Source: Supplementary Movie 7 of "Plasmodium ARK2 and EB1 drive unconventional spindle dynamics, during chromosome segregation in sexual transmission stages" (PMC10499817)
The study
The authors tag the kinase ARK2 in the rodent malaria parasite Plasmodium berghei, image it live in the sexual stages, and test what it does there. When activated, a male gametocyte copies its genome three times (1N to 8N) within about 8 min without dividing its nucleus, while flagellar axonemes are built in the cytoplasm.

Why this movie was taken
It is part of the basic description of where ARK2 is. A live gametocyte from a cross of two tagged lines, with no knockdown, is filmed within the period 4 to 6 min after activation. Green is ARK2-GFP; red is kinesin-8B-mCherry, a marker of basal bodies and axonemes in the cytoplasm; blue is DNA (Hoechst). Single merged panel, 8 frames, widefield microscope. No clock or scale bar is visible; the frame interval is not stated for this movie (5 s for stills of a related one). The authors note that the fluorescent tags bleach after 2 to 3 min.

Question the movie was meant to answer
Where is ARK2 relative to the DNA and to the kinesin-8B-labelled structures, and how do the two signals change over time?

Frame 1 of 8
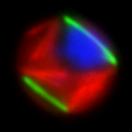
A male gametocyte is partway through its rapid replication, with ARK2 gathered on two nearly straight, rod-like arrays that are probably two mitotic spindles. In *Plasmodium*, mitosis is closed: spindles form inside an intact nucleus while axonemes, the cores of the future flagella, assemble in the cytoplasm. Other work shows that a bipartite organising centre spanning the nuclear envelope links each spindle pole to basal bodies outside, so every future gamete should receive a genome and a flagellum (PMC8789139). This movie asks whether ARK2, an Aurora-related kinase, belongs to the nuclear or the cytoplasmic half, and how the two change together.

Here, one ARK2 array runs along the edge of the DNA mass and is about twice as bright at its ends as at its middle; the other lies across the cell, where little DNA is in focus, and is more even. Two spindles would fit the second round of division, though one frame cannot prove it. Kinesin-8B is largely excluded from the DNA and fills the cytoplasm in broad streaks, probably growing axonemes. Several converge on the ends of the ARK2 rods, as expected if spindle poles and basal bodies are coupled. A fainter one lies just outside the DNA-side rod and nearly parallel to it, so the two partly overlap in projection. Widefield blur limits how precisely either contact can be judged.

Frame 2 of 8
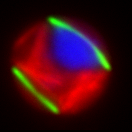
Both spindles are lengthening and ARK2 is parting into their two halves, which is how mitotic spindles behave as their poles are driven apart. In a cell of unchanged size, each ARK2 array is roughly a seventh longer from end to end, so a drift of the cell cannot explain it, though a slight roll could add to it. Along the DNA, ARK2 thins at the midpoint while staying bright and thick toward both ends; the array across the cell now shows a waist too, still about half as bright as its ends. Bleaching should dim the whole rod rather than its middle, so ARK2 is probably moving poleward with shortening half-spindles, or being lost from the midzone. The two spindles lengthen in step, which would fit a shared cell-cycle signal, but the DNA-side one is further along in losing its midzone.

The DNA mass stays single, with the longer spindle bowing around its edge, consistent with division inside an undivided nucleus. Kinesin-8B streaks still meet the ARK2 ends. The one beside the DNA-side rod remains there, slightly outside it and straighter, without thinning at the middle as ARK2 does, which supports linked but separate nuclear and cytoplasmic structures.

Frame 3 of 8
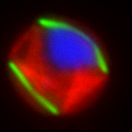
Both spindles keep elongating, and the one beside the DNA is now bending, as expected if its poles are still being pushed apart inside a small, round cell. The end-to-end distance of each ARK2 array grows by roughly a tenth while the cell keeps its size, and the DNA-side array lengthens more than that along its curve, bowing about twice as far from a straight line. Its ARK2 midzone has faded to a thin bridge between bright polar segments. The other array stays nearly straight and keeps ARK2 through its waist at about half the brightness of its ends, so it is a step behind. ARK2 is probably staying with the shortening half-spindles, though loss from the midzone would look similar.

The DNA remains one mass, so separating spindle halves has not yet split it visibly. Strong kinesin-8B streaks run between neighbouring poles of the two spindles, which fits axonemes anchored at basal bodies near those poles, but blur hides individual basal bodies. The faint streak that lay beside the DNA-side spindle stays straight while the ARK2 array bows past it, so it now crosses the DNA in projection, probably above or below the nucleus. That parting is direct evidence that the two are different structures.

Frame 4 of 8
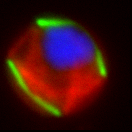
The DNA-side spindle has almost finished separating into two half-spindles, while the second spindle is following the same course slightly later. ARK2 on the DNA side now forms two bright polar segments, joined only by a trace around the edge of the DNA. Its poles are just a few percent farther apart, yet the curve joining them is about a tenth longer and bows more strongly. The spindle is therefore probably still extending, with its poles held back by the round cell so that the added length goes into the bend. The second spindle's poles part by a little under a tenth; it now bows outward as well, and its ARK2 waist holds at about half the brightness of its ends. Bleaching alone would not remove ARK2 from the middle while leaving the poles bright, so poleward retention or midzone loss remains more likely.

The DNA is still one mass despite this separation. Kinesin-8B streaks still reach the poles. One runs roughly beside the second spindle but on its inner side, and the faint one over the DNA cuts straight across while the ARK2 arc bends around the edge, so neither follows the spindle's shape.

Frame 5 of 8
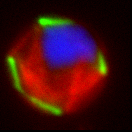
The DNA-side spindle has now separated into two half-spindles, and the second has nearly done so. The last ARK2 bridge around the DNA is gone. The half-spindle segment nearer the cytoplasmic notch in the DNA is shorter by about a quarter, lost from its inner end, while its partner shortens much less; both stay bright at the pole. The pole-to-pole distance has stopped growing, so the wider gap comes from ARK2 retreating poleward, probably on shortening half-spindles. Without a microtubule marker, ARK2 leaving the inner ends first would look the same. The second spindle is bending sharply at its waist, where a thin ARK2 thread remains at about a third of the end brightness. Its poles are barely farther apart but its curved length still grows by about a tenth, as if it extends against the cell boundary and buckles.

The DNA is still one mass, but it has become more angular, with a deeper notch on its cytoplasmic side and a lobe toward one half-spindle. This may be chromatin pulled by the spindle, though a focus shift could contribute, and in other work chromatin condenses only at the end of the third round (PMC8789139). Kinesin-8B fills the notch, and its streaks still meet the poles without following ARK2's retreat, consistent with axonemes being separate from the spindle.

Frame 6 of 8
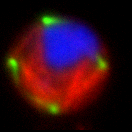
Both spindles have collapsed to their poles, leaving ARK2 in four compact foci, so this round of division is probably ending. The second spindle has caught up: its thread at the bend is gone, and each half has shortened abruptly, to about a third of its former bright length. The foci carry faint tails pointing back along the former spindle, as expected if half-spindle microtubules are depolymerizing toward the poles, although ARK2 detaching from them would look similar. Bleaching could dim the segments but would not concentrate what remains at the poles. The two poles of each spindle also draw closer by roughly a tenth, while neighbouring poles of different spindles move apart and the cell keeps its size. The cell is therefore not simply shrinking; the poles probably spring back once the spindle that pushed them apart is gone.

The DNA is still one mass, tapering to two of the foci, which strengthens the idea that chromatin is attached there, without showing segregation. Kinesin-8B streaks stay long and still run between neighbouring poles. Their persistence while ARK2 collapses is good evidence that the axonemes are separate from the transient spindle.

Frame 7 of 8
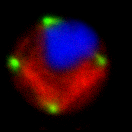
The second spindle has finished collapsing, so ARK2 now sits almost entirely at the poles. Its long tails are nearly gone, leaving one compact, rounded focus and one with a short stub, as expected if the last half-spindle microtubules have depolymerized or released ARK2. The DNA-side focus with the stronger tail still keeps much of it, so the spindle that separated first is not the first to clear fully. The DNA-side poles are about 6% closer together, mainly because one moved inward, and the second pair about 2%, so the relaxation continues more weakly, though a focus shift could contribute.

The DNA is still one mass. It abuts one nearby focus and falls just short of the other, and its notch is shallower, so the tapering I took as chromatin attachment is weaker evidence. Kinesin-8B streaks persist between neighbouring poles, and one links the second spindle's two poles by a straight path inside the spindle's former curve, again separating axonemes from spindle. The faint streak over the DNA is no longer seen, but the dimmest kinesin-8B signal is cut off in this frame, so that does not show disassembly. Four foci could each seed a spindle for the third round, but none has formed yet.

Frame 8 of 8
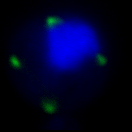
The gametocyte ends the sequence with ARK2 still parked at four poles and no new spindle visible, so this round has probably finished before the next begins. The poles within each pair draw another 4 to 5% closer, so the relaxation that followed spindle collapse goes on. All four ARK2 foci dim together, but this frame is displayed on a different brightness scale, so the dimming cannot be read as release of ARK2. Their shape says more: all four remain compact. One pole of the second spindle is the most diffuse but has not broadened, and its partner is now slightly elongated, too little to call a new spindle.

The kinesin-8B signal vanishes everywhere at once, most likely a missing or switched-off channel rather than axonemes disassembling in one interval.

The DNA stays one mass despite two separated spindles, so no nuclear division is seen. One adjacent pole shifts closer to the DNA while the DNA edge hardly moves, which says little about chromatin attachment. Overall, ARK2 went from full-length spindles to their poles, without following the kinesin-8B streaks while those were visible.

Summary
A male *Plasmodium* gametocyte divides its replicated genomes on spindles inside an undivided nucleus while axonemes assemble outside. Other work links spindle poles to basal bodies across the nuclear envelope (PMC8789139). No clock is visible, so only frame order and the 4 to 6 min window after activation give timing; intervals near 5 s would be a guess.

In frame 1, ARK2 marks two probable spindles. They then elongate and bend around the cell edge while ARK2 thins at their midzones. The DNA-side poles move apart by about 30% through frame 4 and the second pair by 40 to 50% through frame 5; measured along their curves, the spindles lengthen by about half and two-thirds. The DNA-side bridge is gone by frame 5, and the second has broken by frame 6, when ARK2 collapses into four polar foci. From then to frame 8 the poles of each pair draw back together, by about a fifth and a seventh from their widest, as if released; no new spindle appears. The probable cause of the collapse is half-spindles shortening toward their poles, but without a tubulin marker, ARK2 release cannot be excluded. Kinetochores follow the same course of bridge, two rods and two foci in other work (PMC7340582). The visible DNA stays one mass, as expected if chromatin condenses only at the end of the third round (PMC8789139).

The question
The movie answers partly. ARK2 lies on spindle-like arrays, one along the DNA edge, while the main kinesin-8B streaks meet or approach its ends (frames 1 to 5). A fainter streak lies beside the DNA-side array at first (frames 1 and 2), but stays straight while that spindle bows away from it (frames 3 to 5). ARK2 then separates and concentrates at four poles (frames 5, 6 and 8), while the main kinesin-8B streaks stay long through frame 7. So ARK2 changes with the spindle and kinesin-8B with more lasting cytoplasmic structures, the two meeting near the poles. Blur prevents resolving individual basal bodies or proving contact. Kinesin-8B's disappearance in frame 8 is probably a missing channel. Brightness is rescaled between frames, so only shapes and within-frame contrasts are safe to compare. One cell, without a tubulin or kinetochore marker, cannot show what ARK2 binds.

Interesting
1. The second spindle has little visible DNA beside it (frames 1 to 6), although spindles should be intranuclear. A faint Hoechst patch, about a seventh as bright as the main mass or less, lies between the two in frames 1 to 3 and 6; it is missing in frames 4 and 5, where dim signal may be cut off. The nucleus may extend there with chromatin out of focus, or chromatin may be unequally distributed. Confidence is moderate for the pattern, low for the cause. Three-dimensional imaging with nuclear-envelope and kinetochore markers would test this.

2. The spindles break in sequence but both reach compact foci by frame 6. A shared cell-cycle signal might trigger ARK2's collapse while local mechanics set elongation; the poles' recoil after collapse fits spindles that had been pushing against the cell edge. Confidence is low from one cell. Faster imaging of many cells with tubulin and a kinase-activity reporter, plus acute CRK or phosphatase inhibition, could separate these.

3. Kinesin-8B streaks run between neighbouring poles of different spindles, and also straight between the two poles of one spindle: faintly on the DNA side (frames 1 to 6) and strongly on the other (frames 4 to 7). Together they outline a loop through all four poles, which would fit the band of axonemes coiled around the nucleus seen by electron microscopy (PMC10719364), or may merely overlap in projection. Confidence is moderate for the pattern, low for polarity. Expansion microscopy with basal-body and axoneme markers would trace each axoneme to its origin.

